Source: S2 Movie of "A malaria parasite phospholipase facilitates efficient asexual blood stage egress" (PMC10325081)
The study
The authors ask which molecules act when blood-stage Plasmodium falciparum leaves its host red blood cell (egress). One candidate is LCAT, a predicted phospholipase. In the line LCAT:2loxPint, rapamycin (RAP) triggers DiCre excision that disrupts the lcat gene; mock-treated parasites serve as controls.

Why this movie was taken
To compare egress of both groups in one chamber. Purified mature schizonts were held before egress with compound 2 (a PKG inhibitor), which was washed out just before filming at 37°C on a wide-field microscope with a 100x objective. RAP-treated schizonts carry Hoechst DNA stain (blue); mock-treated ones are unstained. Grey is transmitted light, apparently DIC. Left and right panels appear to show the same field; coloured circles on the right are the authors' scoring of individual egress events in two categories. Methods give 5 to 10 s between images; the printed clock reads 18:00 at the end, apparently min:s. Scale bar 10 µm.

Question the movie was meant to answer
How do RAP-treated and mock-treated schizonts behave during egress, and do they differ?

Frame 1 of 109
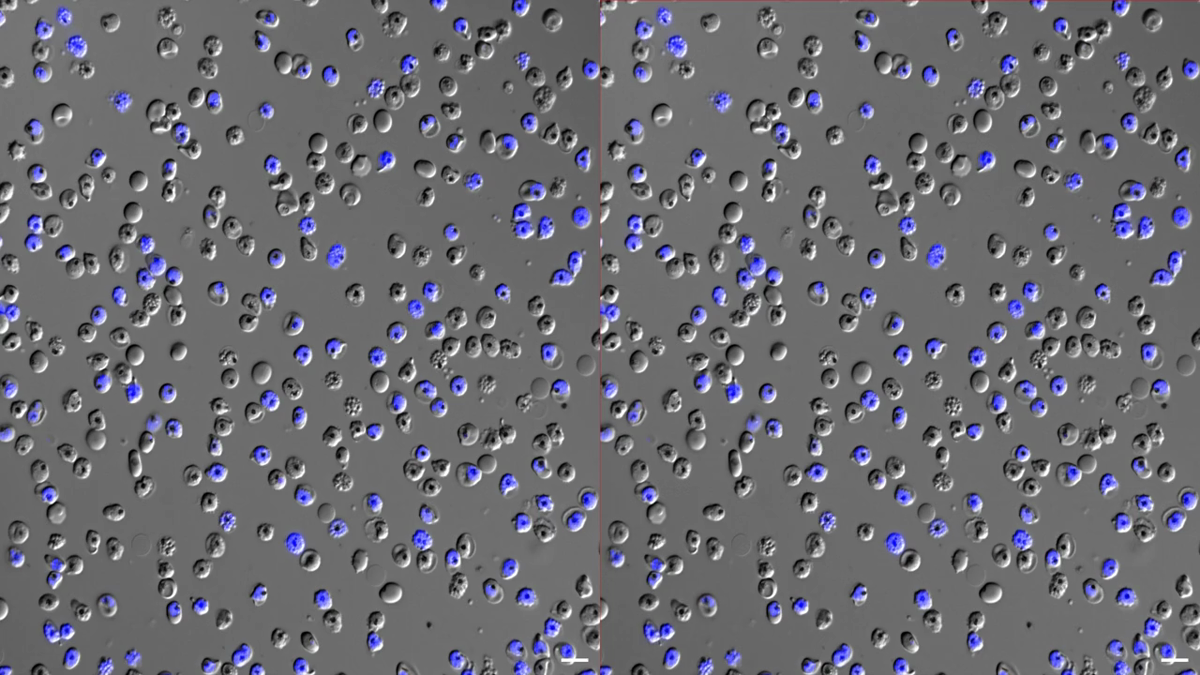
Each schizont here is a nested package: daughter merozoites packed around a residual body holding haemozoin, enclosed by the parasitophorous vacuole membrane (PVM) and then by the host red cell membrane. In established work, rising cGMP activates PKG, which triggers release of the protease SUB1 into the vacuole. The PVM then breaks down, SERA6 helps dismantle the red cell cytoskeleton, and the host membrane bursts to free the merozoites. Compound 2 holds schizonts before PVM rupture, so washing it out starts many of them almost together. The experiment asks whether losing LCAT, a possible membrane-lipid-degrading enzyme, changes this sequence, with control parasites beside the mutants in the same medium. Hoechst marks the RAP-treated group by its DNA; it does not report LCAT itself.

At this point most schizonts of both groups are still intact and compact, many with a dark haemozoin spot and some with a visible rim of host cell around the parasite. A few stained and unstained cells already look like bunches of grapes, with individual merozoites resolved, so they are probably further along, perhaps with the PVM already gone or even ruptured before filming. Smooth discs without pigment are probably uninfected red cells, and faint outlines are probably lysed ghosts. No egress event is scored yet.

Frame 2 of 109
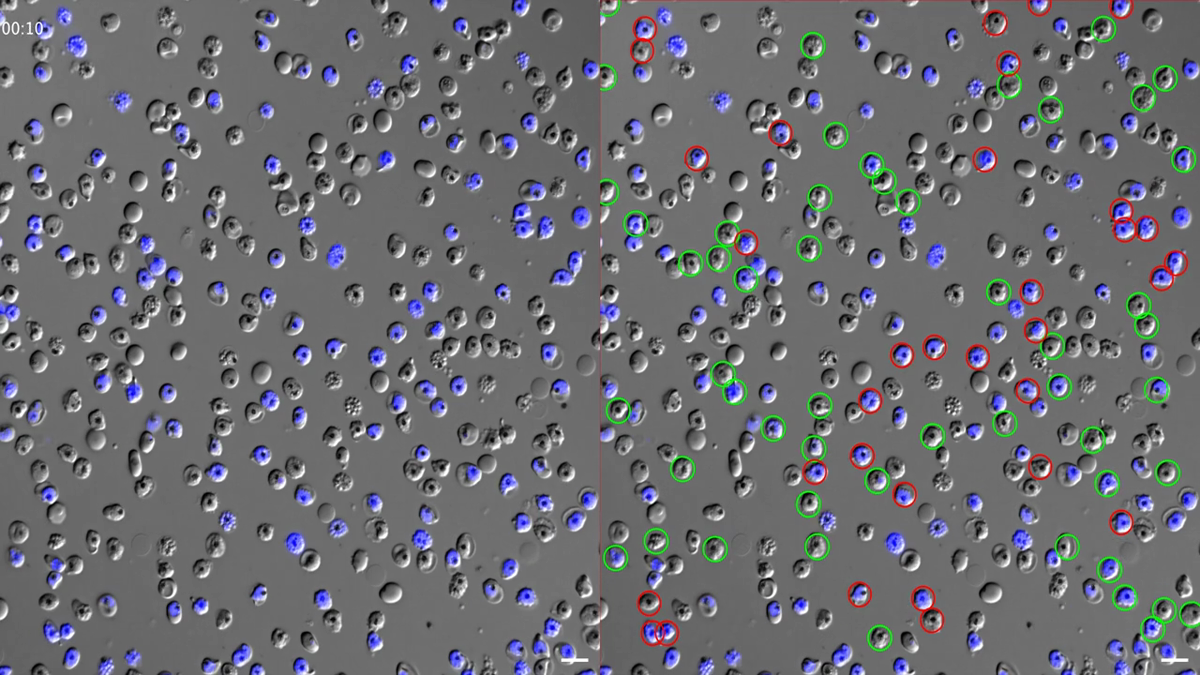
The schizonts are still in the quiet lead-in to egress: over these 10 s no cell swells, ruptures or releases merozoites, in either group. That fits a pathway just freed from inhibition. With compound 2 gone, PKG is probably becoming active again, but calcium release, SUB1 discharge and the first cuts in vacuole proteins would not necessarily alter what transmitted light shows. In other work, visible egress typically follows washout by minutes.

The authors' marks now appear on schizonts that look compact and unruptured, so they seem to tag cells by an outcome still to come. One category falls almost entirely on Hoechst-stained, RAP-treated cells; the other is mostly unstained controls but includes a fair number of stained ones. The categories therefore are not simply genotype, and a mixed mutant outcome is possible. Most bunch-of-grapes cells are unmarked, perhaps because they had passed the scored step before filming.

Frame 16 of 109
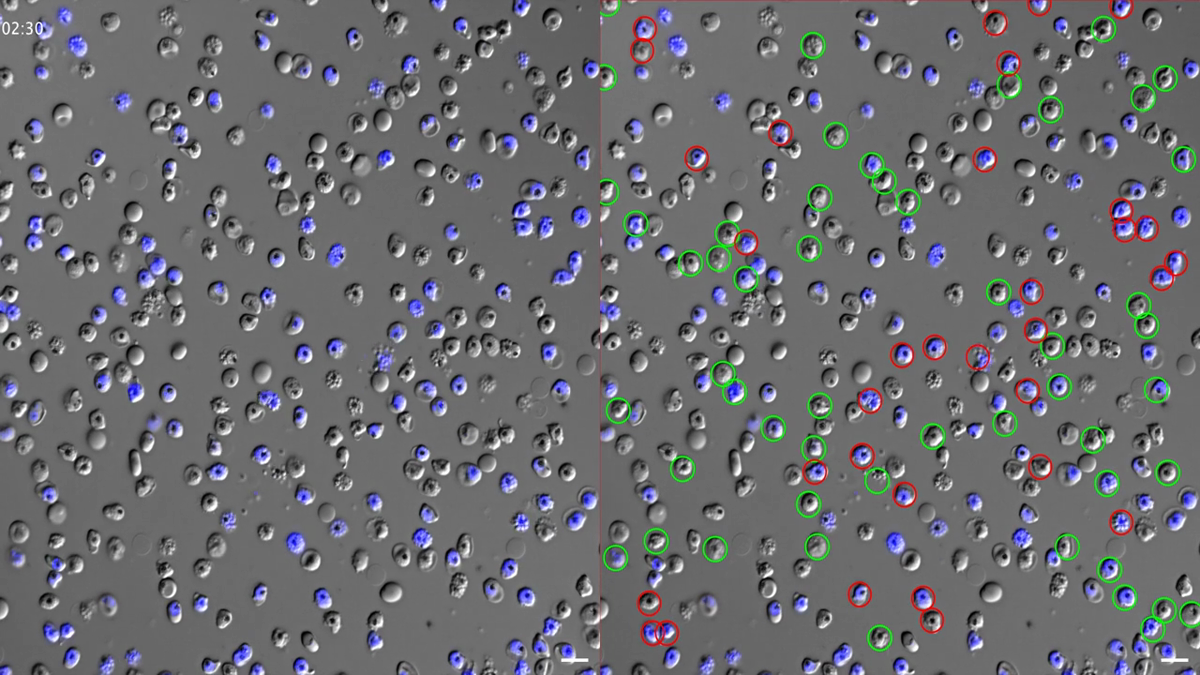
The block is now lifting, and the first schizonts go through egress one by one. The earliest scored cell, which carries only a weak spot of Hoechst, shows separate merozoites by 00:20, holds them together for about a minute, and lets them scatter between about 01:20 and 02:00. In other work, merozoites suddenly becoming visible in transmitted light marks PVM rupture, with the host membrane breaking later (PMC8167364), so this pause probably lies between the two ruptures.

A clearly stained, RAP-treated schizont opens at about 02:00 and its merozoites spread into a loose group that stays in place, so LCAT disruption does not prevent host-membrane rupture in every cell. Two other stained schizonts turn from compact cells into tight groups, one with two lobes at 02:00 and one a rosette by about 02:30. All three carry the category dominated by RAP-treated cells, while the scattering cell carries the other, so the scoring may separate clumped from scattered release; a few events cannot settle this.

Clumping is not confined to mutants: an unmarked, unstained schizont opens at about 01:20 beside a pale ghost of its host cell, yet its merozoites stay in one group. Membrane remnants could cause this, but the contrast does not show what binds them. Most grape-like cells present at the start have not changed, so they may be stalled or already spent.

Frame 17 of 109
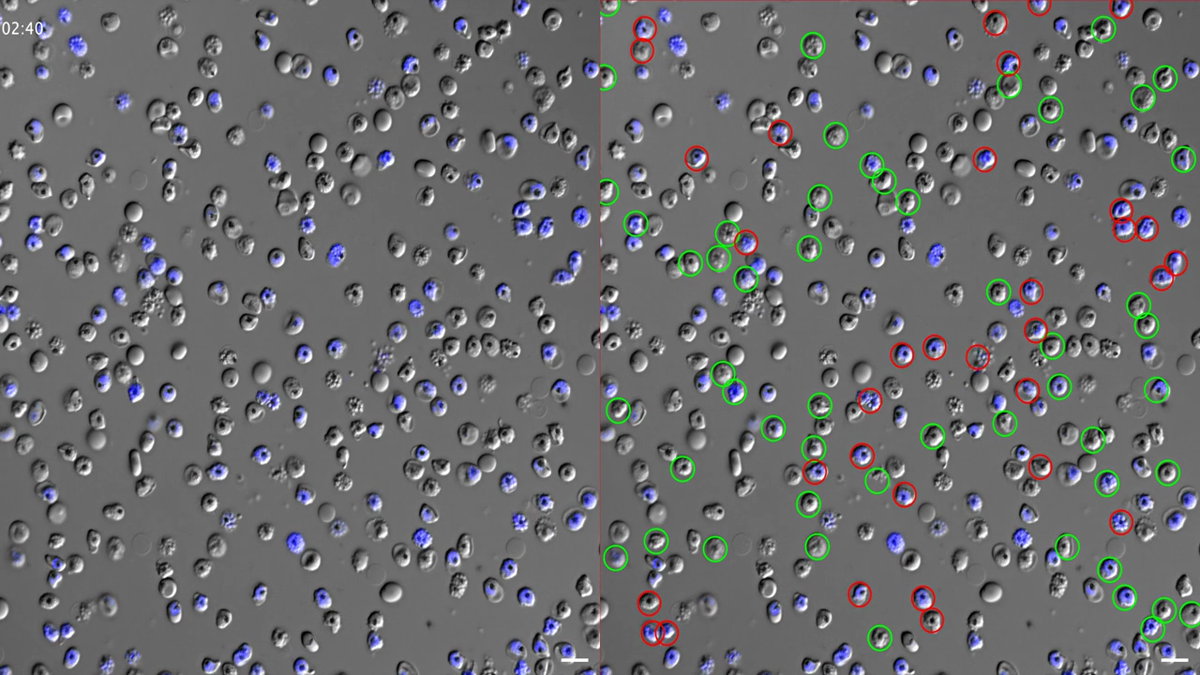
Little advances in these 10 s, and the RAP-treated cells that have begun egress keep the form they had taken. The first stained schizont to rupture still has its merozoites in a loose group of much the same spread as at 02:30. Its Hoechst now lies on the scattered merozoites, but that is a fresh fluorescence image replacing one taken at 02:00, not a sudden loosening.

The stained schizont with two lobes, visible since about 02:00, shows them slightly better separated, each still tight, and the other stained rosette stays gathered. The merozoites are therefore held within each lobe rather than by one envelope around both. Remnants of PVM or host membrane that LCAT would normally help degrade could do this, but that is a guess; adhesion to the residual body or to neighbouring merozoites would look similar.

One pale control now shows distinct merozoites within a still-rounded outline, probably because its PVM has broken down. Most other schizonts, stained and unstained, remain unchanged, showing that the cells are not closely synchronised.

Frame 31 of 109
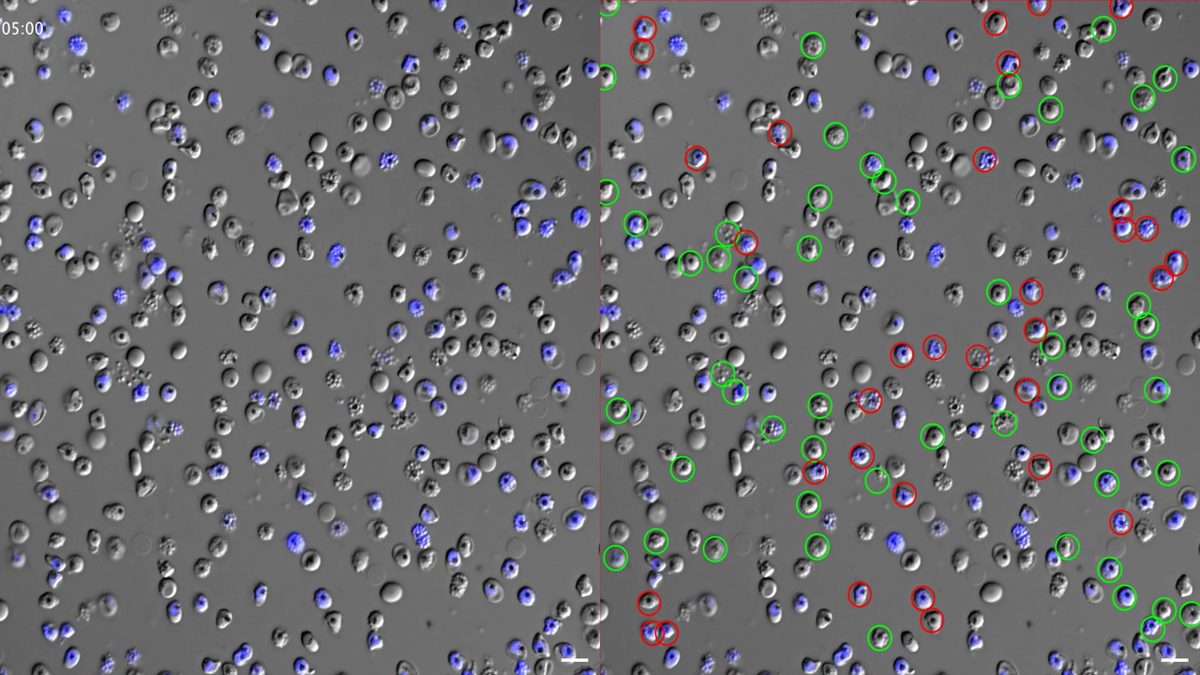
Egress is spreading through the population, and the two groups increasingly differ in what happens after the merozoites become visible. Among controls, one opens at about 02:50 but keeps a loose group for over a minute before it thins; a second bursts at 04:50 and scatters almost at once; a third resolves into merozoites at 04:40 and is loosening by 05:00. Three RAP-treated schizonts instead become rosettes at about 04:00, 04:20 and 04:30 and stay gathered. The one at 04:20 is surrounded at first by a faint outline, so its PVM has probably ruptured while the host membrane, or much of it, still encloses the merozoites.

The two stained lobes have drifted a little apart over two minutes, yet each remains tight. The first stained schizont to rupture keeps its loose group without clearly dispersing further. Merozoites should drift apart once the membranes are gone, so something probably still holds these together. Incompletely broken-down membrane would fit loss of a lipid-degrading enzyme, but LCAT's part is not shown.

The defect is not uniform: one stained schizont in the mostly-control category has just opened into a loose group with some merozoites outside it. Unmarked schizonts of both groups also form clusters at about 04:00, so the marks do not cover every event and clustering alone does not identify a mutant.

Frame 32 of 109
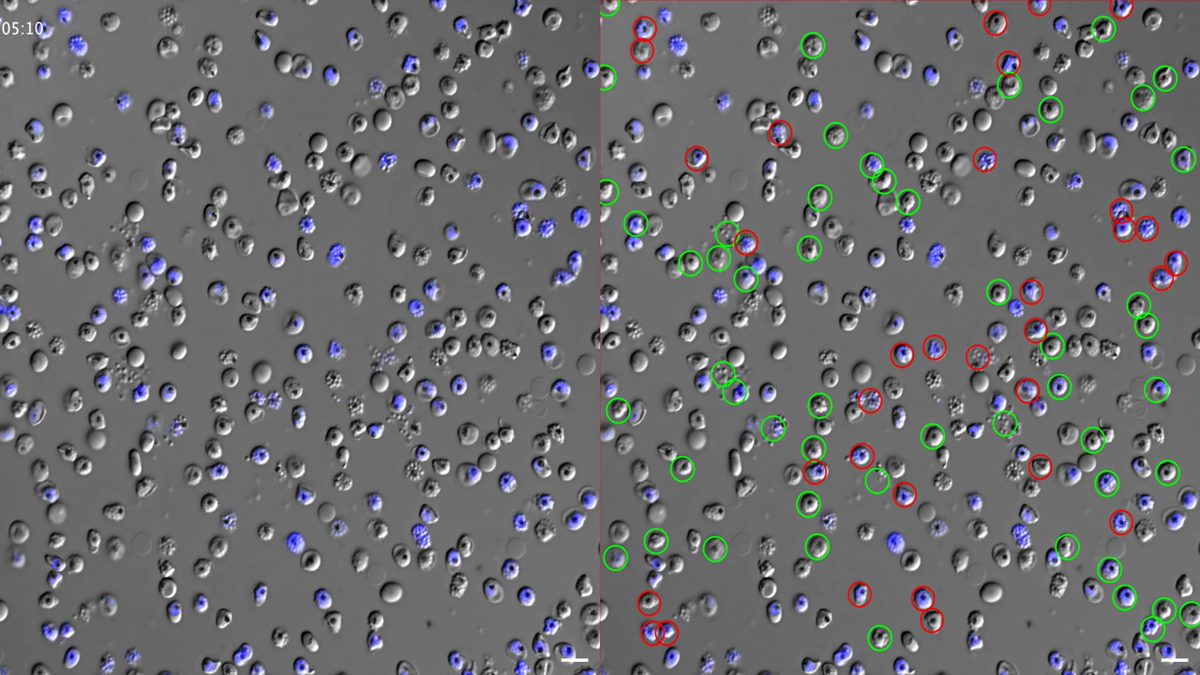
Rupture and dispersal are again separate steps here. In one control that was already opening, the merozoites go from a tight group to a loose scatter within these 10 s, so once the membranes give way little seems to hold them. Over the same interval, a RAP-treated schizont in the category dominated by stained cells changes from a compact body into a rosette of distinct Hoechst-stained merozoites, with its haemozoin now off to one side, against the neighbouring schizont. Its enclosing membranes have probably just opened, but the merozoites have not spread, and one frame is too soon to call that lasting.

The older stained pair of clusters stays together, so its retention is not simply a matter of recent rupture. By contrast, the stained schizont scored with most controls loosens further, again showing that some RAP-treated cells disperse well. Whether undegraded PVM holds the clumped ones remains a guess.

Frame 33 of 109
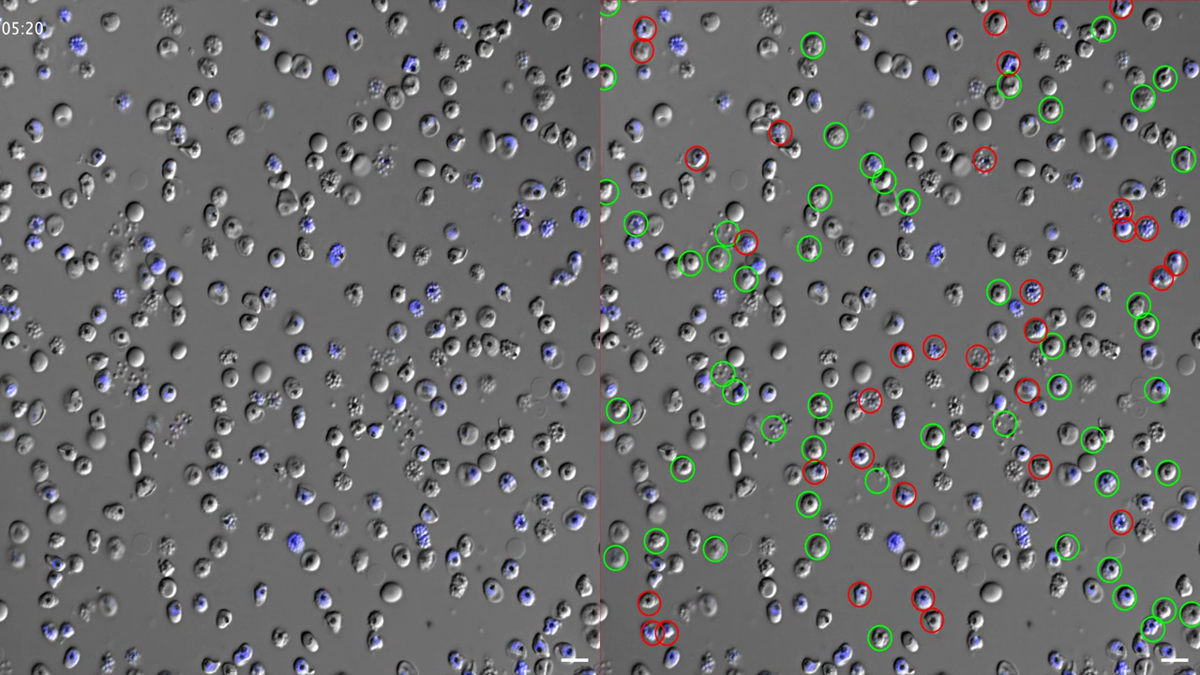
Another RAP-treated schizont passes abruptly through a first step of egress, and its merozoites stay clustered. It was a compact parasite with a clear rim of host cell at 05:10; by 05:20 the rim is gone and it is a rosette of separate merozoites. Merozoites becoming visible this suddenly is the known sign of PVM rupture in transmitted light (PMC8167364). Whether the host membrane has opened too is uncertain, because the rosette does not spread beyond the old cell outline.

The rosette that appeared in the last frame remains gathered. A stained clump in the same category, tight since 04:00, now loosens into a wider cluster, so in that cell a second step, perhaps host-membrane opening, follows the first by more than a minute. The control already dispersing spreads further, and the old stained pair still holds together. Mutant clusters can thus be a pause before rupture, retention after it, or both; transmitted light does not separate these here.

Hoechst signal falls in many stained cells at once, including intact ones, as a new fluorescence image comes in. This is probably an imaging change rather than DNA loss, and pale clusters should not be reassigned as controls.

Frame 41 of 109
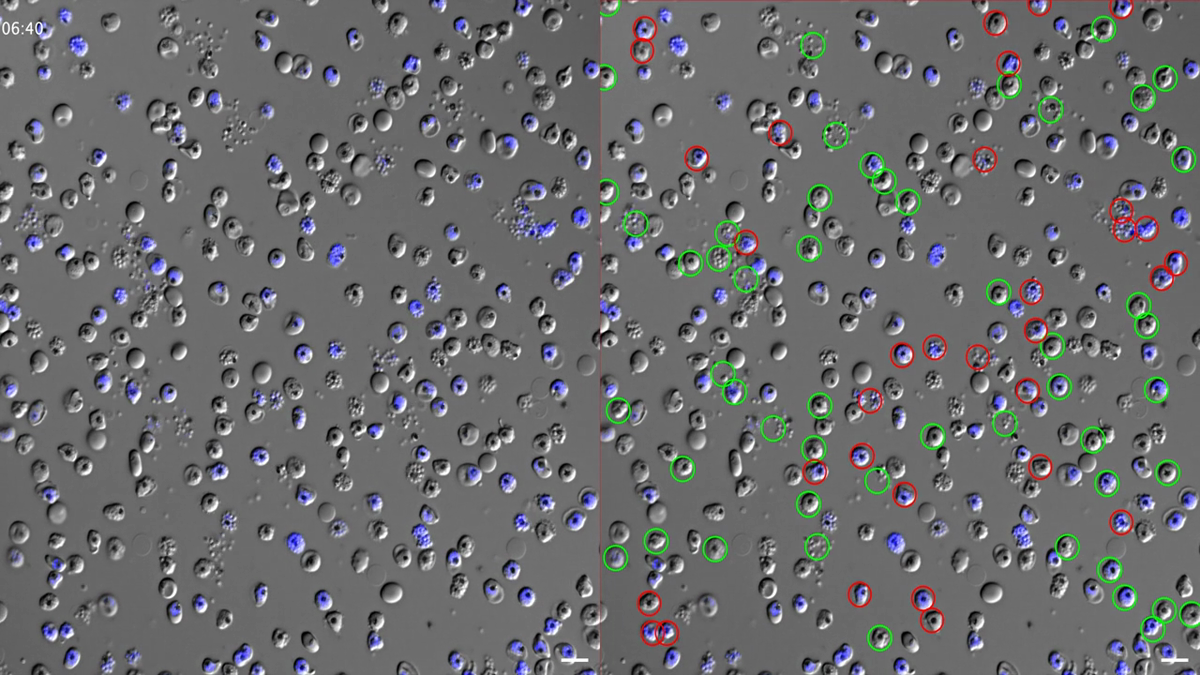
A wave of egress runs through both groups in these 80 s. Four marked controls release their merozoites. One opens at about 05:40 and holds them loosely for nearly a minute before they scatter; the other three go from compact or pale cells to scatter within about 10 to 20 s, between 06:00 and 06:30, so little restrains them after rupture. Another control has turned from a smooth, pale body into distinct merozoites that remain grouped, probably because its PVM has broken down while the host membrane still holds.

Two RAP-treated schizonts in the mostly-control category also disperse. One opens at about 05:40 and is widely spread by 06:00; the other, a rosette since about 05:30, scatters after 06:10. Resolved merozoites therefore need not mean failed release, and mutants can match controls in speed.

In the other category, a compact stained schizont beside two existing rosettes ruptures by 05:50. Its merozoites spill into its neighbours' clusters, forming one Hoechst-stained aggregate; some move outward, but many stay in a dense arc. The older stained pair and several other mutant rosettes remain clumped. This strengthens the contrast in dispersal, without identifying what holds those merozoites.

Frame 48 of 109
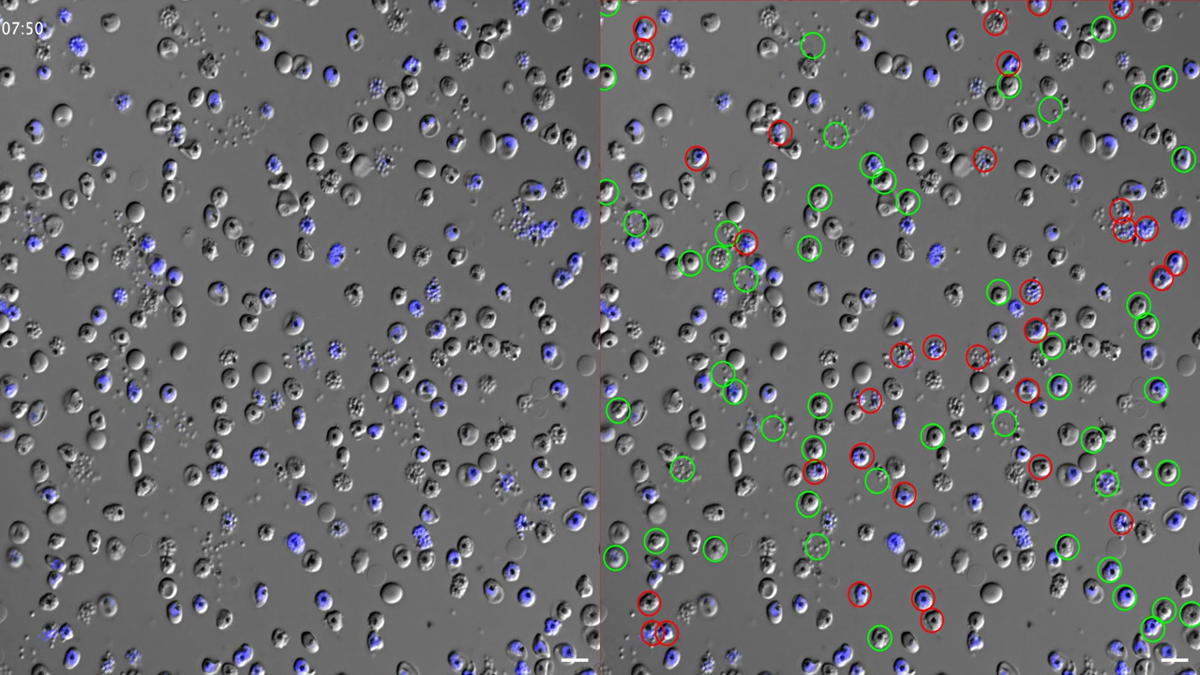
Several RAP-treated schizonts break open here, and they differ in how far their merozoites spread. One in the mostly mutant category is compact until 07:10 and by 07:20 is a loose group that still hangs together half a minutes later, so release is wider than a rosette but stops short of scattering. Another there opens at 07:10, sheds a few merozoites and keeps the rest as a clump, and a third becomes a tight rosette at 07:20 to 07:30 at the edge of the field. A stained schizont scored with most controls opens at about 07:40; by 07:50 some of its merozoites have moved out around a core that is still dense. LCAT disruption therefore seems to make restraint more likely rather than inevitable.

One control opens at 06:50 and its merozoites scatter over the next half minute or so, while those from most earlier controls have largely left their release sites. Two cells without Hoechst signal but scored in the mostly mutant category also open into groups that stay together, at 06:50 and 07:40. Some controls may clump too, or these are mutants that stained poorly.

The dense stained arc persists over 70 s, consistent with something still tethering those merozoites.

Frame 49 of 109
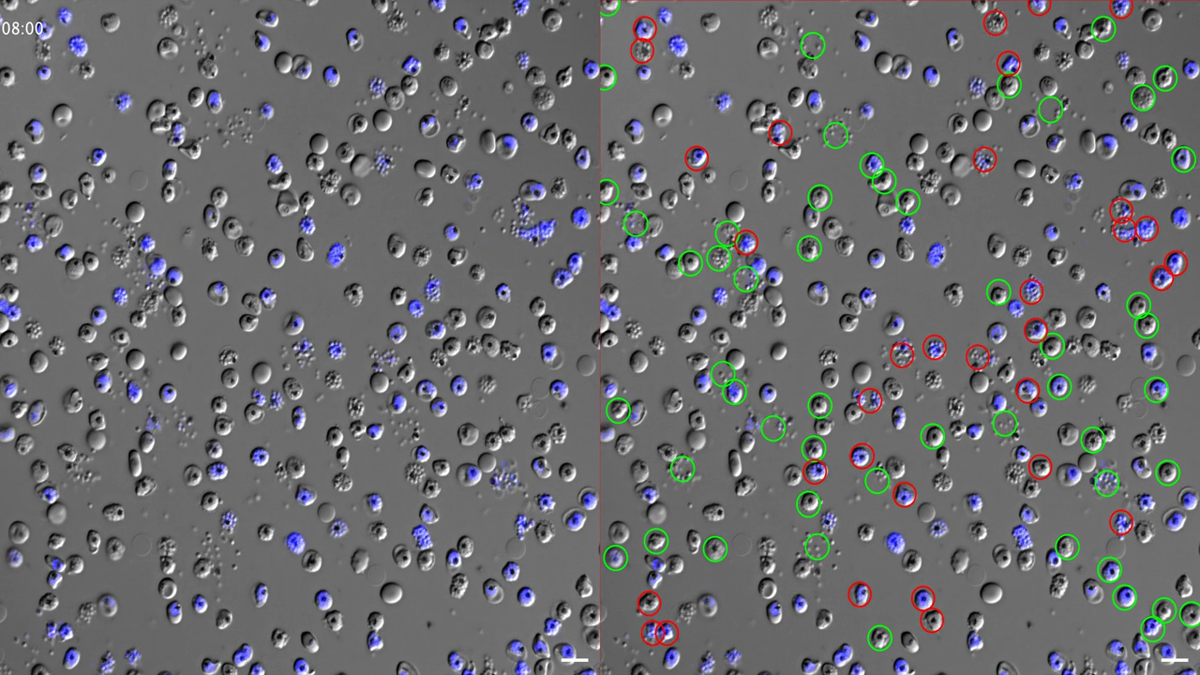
The clearest change is a RAP-treated schizont scored with most controls finishing its dispersal. At 07:50 its Hoechst-stained merozoites still surrounded a dense core; by 08:00 that core has broken up and they are spread across a wider, open patch. Its merozoites separate within 10 s, so whatever held that core together gave way quickly. In other work, the ruptured red cell membrane curls and buckles, flinging merozoites outward (PMC5500368). That could contribute here, but the curling is not resolved.

The other stained groups show the contrast. The dense arc keeps its merozoites packed, the group that opened at 07:20 shifts but remains together, and neighbouring rosettes shift only slightly. Their merozoites have some freedom to move but do not separate, as expected if residual membrane or mutual adhesion restrains them. Loss of SERA5, another egress protein, leaves similar clusters held in partly ruptured membrane that disperse over minutes (PMC5500368), so incomplete membrane removal is a plausible cause without being shown here. Most remaining compact schizonts, stained and unstained, have not visibly advanced.

